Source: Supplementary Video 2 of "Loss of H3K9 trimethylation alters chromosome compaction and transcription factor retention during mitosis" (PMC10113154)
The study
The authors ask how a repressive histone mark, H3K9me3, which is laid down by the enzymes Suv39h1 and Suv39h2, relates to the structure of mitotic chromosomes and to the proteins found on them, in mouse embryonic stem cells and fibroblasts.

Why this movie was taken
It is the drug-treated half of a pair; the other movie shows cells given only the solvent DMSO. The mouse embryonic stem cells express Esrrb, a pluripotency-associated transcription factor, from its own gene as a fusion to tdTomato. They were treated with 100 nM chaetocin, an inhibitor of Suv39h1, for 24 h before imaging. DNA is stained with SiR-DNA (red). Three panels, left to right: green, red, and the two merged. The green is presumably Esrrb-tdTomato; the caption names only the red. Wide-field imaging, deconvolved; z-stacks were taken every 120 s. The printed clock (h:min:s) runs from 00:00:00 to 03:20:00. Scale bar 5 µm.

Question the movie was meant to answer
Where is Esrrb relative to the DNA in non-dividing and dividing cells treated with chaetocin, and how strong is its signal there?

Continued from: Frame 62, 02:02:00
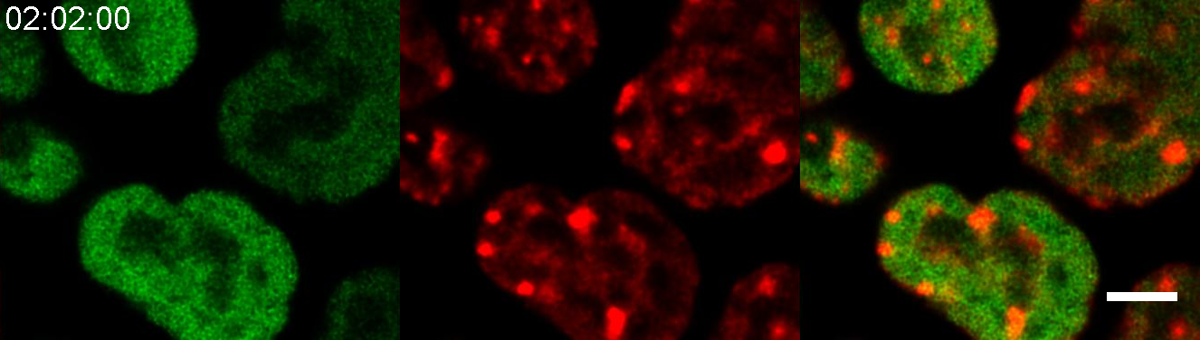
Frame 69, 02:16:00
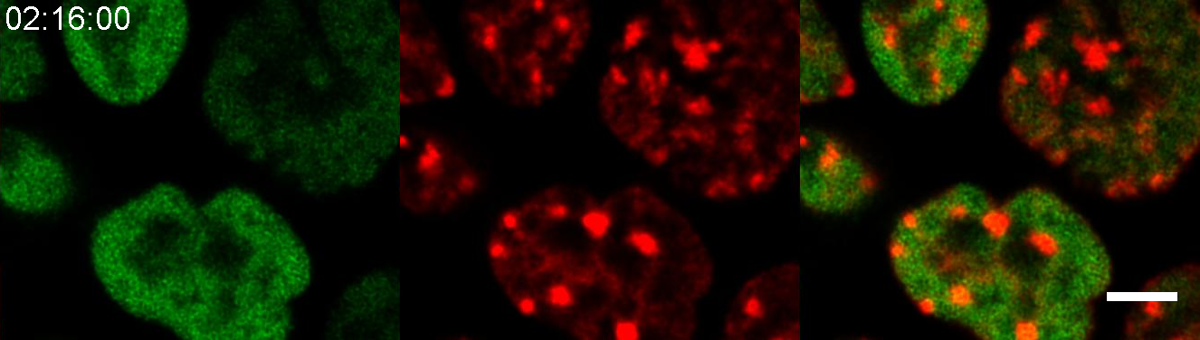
The large, Esrrb-low neighbour may be starting to condense its chromosomes, as in early prophase. Until 02:08:00 it keeps fine-textured chromatin, a large chromocenter near its lower edge and a clear Esrrb-poor, nucleolus-like band. By 02:12:00 that chromocenter gives way to smaller edge foci and the inner one has grown a knobbly, branched outline. By 02:16:00 many uneven DNA clumps fill the nucleus and line its rim, while Esrrb turns dimmer and grainier and the band loses its outline. This resembles the first cell's prophase at 00:08:00, but focal movement could also swap foci in and out. Esrrb still ends at the nuclear edge, so the envelope is probably intact. Rounding and thread-like chromosomes would settle it.

The bottom nucleus remains in interphase: a second chromocenter brightens from 02:06:00 beside a nucleolus-like area, more likely coming into focus than assembling. The daughter nucleus narrows slightly but stays in G1, with no Esrrb enrichment at its foci.

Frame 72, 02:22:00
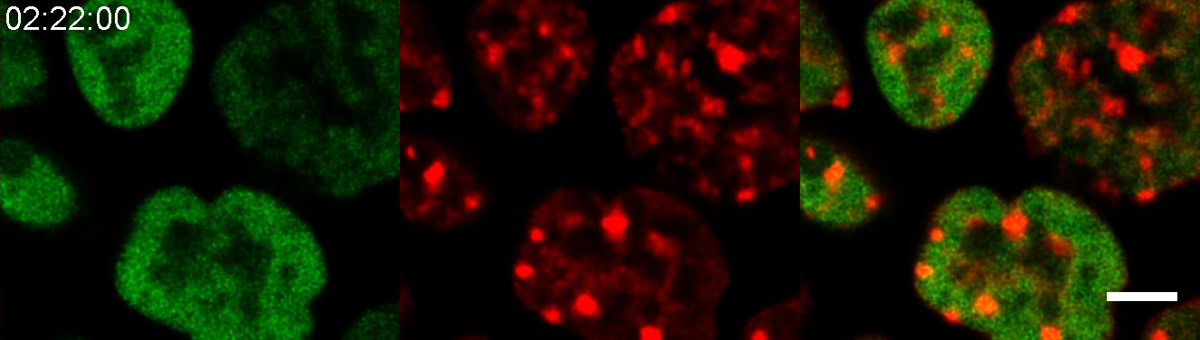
The large, Esrrb-low neighbour still looks as if it is condensing its chromosomes, but it has not committed visibly to mitosis. Its chromatin stays gathered in uneven clumps and short strands separated by DNA-poor gaps, and Esrrb is dim and patchy. Esrrb still ends at the nuclear edge with no cytoplasmic haze, so the envelope is intact, and the nucleus has not rounded; its lower flank instead becomes uneven, leaving a faint DNA-containing flap by 02:20:00. The first cell broke down its envelope within ten minutes of looking like this, so either this prophase is slower or the clumping is interphase chromatin seen at a new depth. The large inner chromocenter extends strands beside a DNA-poor area at 02:18:00 to 02:20:00, then looks compact again, which also fits shifting focus.

The bottom nucleus keeps its notch, while its second bright chromocenter fades, supporting a focal explanation for its earlier brightening. The daughter remains in G1, with clear Esrrb-poor, nucleolus-like areas and small foci without Esrrb enrichment.

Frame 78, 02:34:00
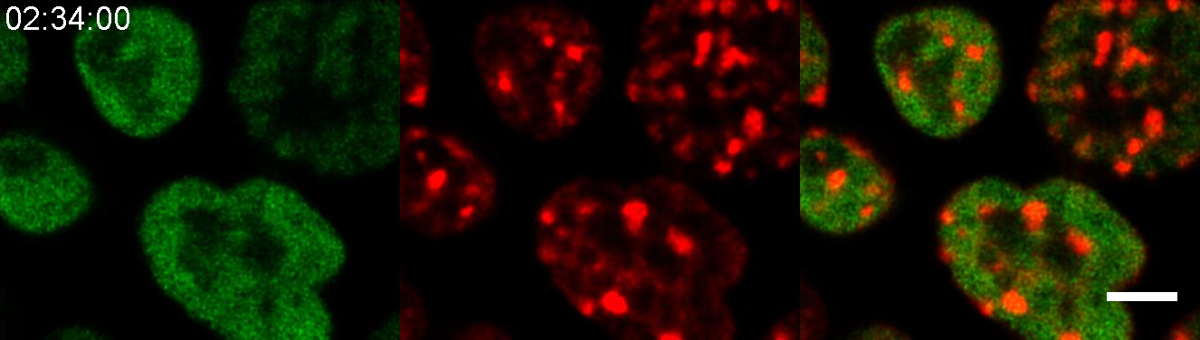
The large, Esrrb-low neighbour now looks much more convincingly in prophase. From 02:24:00 its DNA gathers into thicker clumps and short rods separated by wider gaps. Between 02:32:00 and 02:34:00 its outline becomes rounder, discrete DNA masses line the rim and a DNA-poor interior opens, much like the first cell at 00:08:00. Condensin-driven compaction of chromosomes still tethered to the envelope would produce this, although so abrupt a last step may include a focal shift. Esrrb becomes patchy with the chromatin and is weak in the cleared interior, suggesting that part of it stays with condensing chromosomes, again without concentrating at the brightest foci. It still ends at the nuclear edge with no cytoplasmic haze, so envelope breakdown is not evident. If condensation began near 02:16:00, this prophase is slower than the first cell's visible one; chaetocin cannot be blamed from two cells.

The bottom nucleus remains in interphase: its upper notch becomes shallower while its nucleolus-like areas persist beside chromocenters. The daughter stays in G1.

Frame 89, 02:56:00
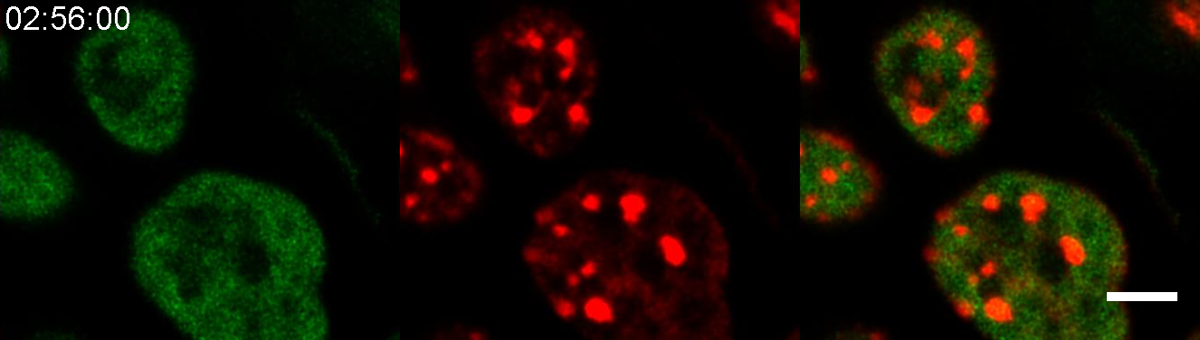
The large, Esrrb-low neighbour has entered mitosis, confirming the prophase suspected since 02:16:00. By 02:38:00 its chromosomes are thick rods along the nuclear rim and around a cavity poor in DNA and Esrrb, perhaps a nucleolar remnant or an envelope fold. At 02:40:00 Esrrb still ends at the nuclear edge; by 02:42:00 thread-like chromosomes lie in a faint Esrrb haze with no nuclear boundary, so the envelope broke down between these times and the unbound Esrrb diluted into the cytoplasm. Esrrb still follows some chromosomes at roughly two to three times the haze, but this cell's low expression makes retention hard to judge. The chromosomes then gather away from the near side of the cell, probably drawn in by the spindle, and mostly leave view, so alignment cannot be followed.

Esrrb also fades by a quarter to a third in every interphase nucleus between 02:34:00 and 02:52:00 while their DNA signal hardly changes. A loss shared by unrelated cells points to bleaching or an imaging change rather than protein turnover. From about 02:46:00 a thin strip carrying both Esrrb and DNA signal appears beside the mitotic cell, possibly the edge of another nucleus.

The bottom nucleus loses its notches and rounds out, perhaps as outside pressure eases, while its chromocenters persist. The daughter's few bright foci grow larger from 02:48:00, compatible with chromocenter merging, still without Esrrb enrichment.

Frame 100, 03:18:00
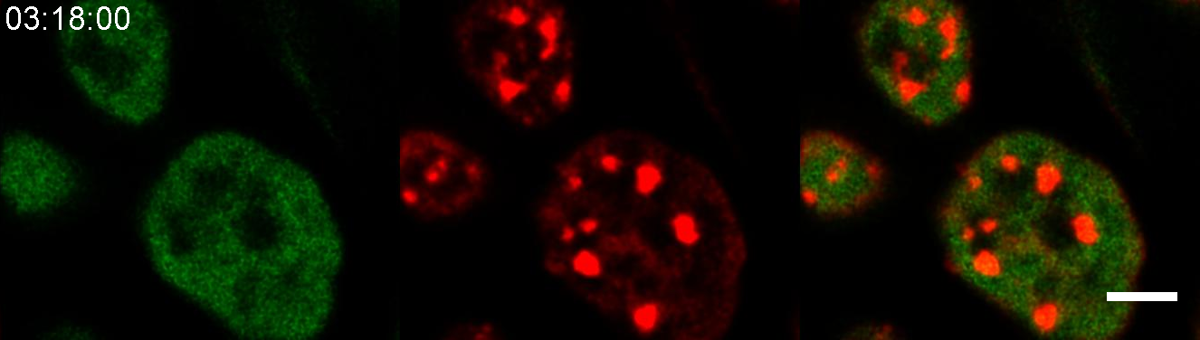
The interphase nuclei hold their organisation through this interval, and the main change is another brief deformation of the bottom nucleus. A shallow notch forms in its upper edge by 03:08:00 and is largely smoothed out by 03:18:00, so the rounding at 02:56:00 did not end the shape changes. Its large chromocenters keep their places around the Esrrb-poor, nucleolus-like areas, which suggests that chromatin anchored to nucleoli moves with the nucleus. The bright chromocenter that appears at its lower end by 03:12:00 has probably shifted into view with the whole nucleus rather than assembled. Esrrb still stops at the nuclear edge and does not concentrate at chromocenters.

Esrrb brightens together in the bottom and left nuclei until about 03:10:00, then dims again by 03:18:00. A shared, reversible swing of this kind is more likely focus or illumination than bleaching or regulation, so brightness late in the movie says little about protein amount.

The daughter nucleus keeps a few large foci around its nucleolus-like area. Their persistence for another 22 minutes strengthens the case for chromocenter merging in G1, though the upper pair looks alternately joined and separate, so no fusion is established.

The mitotic neighbour's main chromosome mass stays out of clear view, leaving its outcome unknown.

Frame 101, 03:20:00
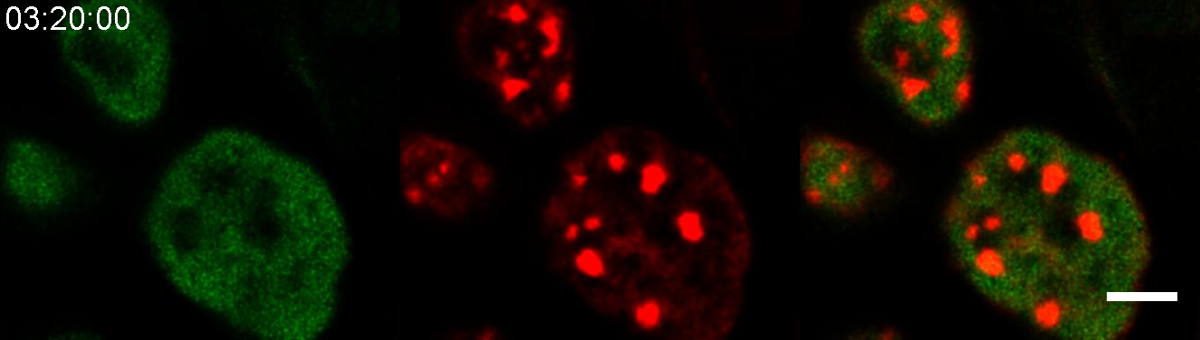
The interphase nuclei do not visibly reorganise in these last two minutes. The bottom nucleus drifts slightly as a unit: its chromocenters keep their relative positions around the same Esrrb-poor, nucleolus-like areas, so the chromatin is held stably at this timescale. The daughter nucleus likewise keeps its few large foci, with Esrrb filling the nucleoplasm and still not concentrated at them. The small left nucleus loses area and sharpness in both Esrrb and DNA, more likely by slipping out of focus than by losing protein.

Across the movie, chaetocin-treated cells keep Esrrb nucleoplasmic in interphase. In the one division followed closely, about a quarter of the cell's Esrrb signal in the section stays on chromosomes, at roughly three times the cytoplasmic level, before nuclear Esrrb recovers in G1. Chromocenters remain visible throughout, but H3K9me3 was not imaged, so how far the drug lowered it is unknown. The dividing cell of the DMSO movie also keeps Esrrb on its chromosomes; one division per condition, differently scaled, cannot show whether retention is raised or lowered.

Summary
Esrrb binds DNA to sustain pluripotency; H3K9me3 normally marks the satellite repeats that form chromocenters. In these chaetocin-treated cells, interphase Esrrb fills the nucleoplasm, avoids areas that are probably nucleoli, and chromocenters persist. The central cell shows prophase by 00:08:00 and loses its envelope by 00:10:00, when unbound Esrrb spreads into the cytoplasm while about a quarter of the signal in the section stays on chromosomes. After a ragged plate, sister chromatids separate from 00:30:00, probably once APC/C frees separase. A cell boundary appears by 00:36:00 as Esrrb strengthens on the compact chromatin. The daughter nucleus then swells and Esrrb dips around 00:44:00 to 00:46:00. From about 00:50:00 the cytoplasmic haze drains and nuclear Esrrb climbs until about 01:00:00, probably through import. Its bright DNA foci fall from about ten near 01:00:00 to about five by 01:44:00, compatible with chromocenter merging. The large, Esrrb-low neighbour begins condensing slowly, possibly from 02:16:00, and loses its envelope between 02:40:00 and 02:42:00; its outcome is not seen. The bottom interphase nucleus repeatedly folds and reopens.

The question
The movie answers this partly. In interphase, Esrrb is strong but variable between cells and spread through the nucleoplasm, with chromocenters at about the level of their surroundings (00:00:00, 01:22:00, 03:20:00). In the dividing cell, it lies along the chromosome bodies at about three times the cytoplasmic haze from prometaphase to anaphase (00:18:00 to 00:32:00), and about five times on telophase chromatin (00:36:00 to 00:38:00). It is not concentrated at the brightest DNA foci once the chromosomes congress. The second mitosis (02:42:00) shows weaker Esrrb, two to three times the haze, in a low-expressing cell.

The DMSO movie shows one division with the same course, about 18 minutes from envelope breakdown to anaphase against about 20 here. Its chromosomal Esrrb is about 2.5 times the cytoplasm, but also brighter than its own prophase nucleus, whereas here chromosomes are slightly dimmer than theirs. These two measures point opposite ways and depend on display scaling, background and focus. With one cell each and unmeasured H3K9me3, a chaetocin effect on retention cannot be judged. Esrrb brightness also swings in several nuclei together after 02:34:00, so late intensities are unreliable.

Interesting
1. Esrrb brightens on chromatin by 00:36:00, dips as the chromatin expands, then recovers as the haze drains from about 00:50:00. DNA packing rises almost as much as Esrrb at first, so crowding probably explains most of the peak, with a smaller share perhaps rebinding before import. I am confident of the pattern and fairly confident of the order. Imaging Esrrb with an import reporter, normalising to histone, and comparing a DNA-binding mutant would separate these.

2. The daughter's bright DNA foci become fewer and larger within about an hour of division, with an apparent setback around 02:00:00 to 02:20:00 that is probably focus, and enlarge again from 02:48:00. Chromocenter merging may therefore be gradual and lag behind nuclear regrowth; whether lowered H3K9me3 slows it is unknown. I am moderately sure of the trend. Counting foci in full z-stacks of DMSO, chaetocin and Suv39h-null daughters would test it.

3. The bottom nucleus folds almost in two by 01:40:00 and reopens by 01:48:00, and the large neighbour folds briefly at 00:52:00 to 00:58:00. In fibroblasts and HT1080 cells chaetocin increases nuclear blebbing and rupture, and loss of H3K9me3 softens the nucleus [PMC11988277], but outside forces alone could suffice here and no rupture is seen. I am fairly sure of the deformation, and a chaetocin link is a guess. Comparing shape changes with DMSO, with a lamin marker, actomyosin inhibition and stiffness measurements, would help.

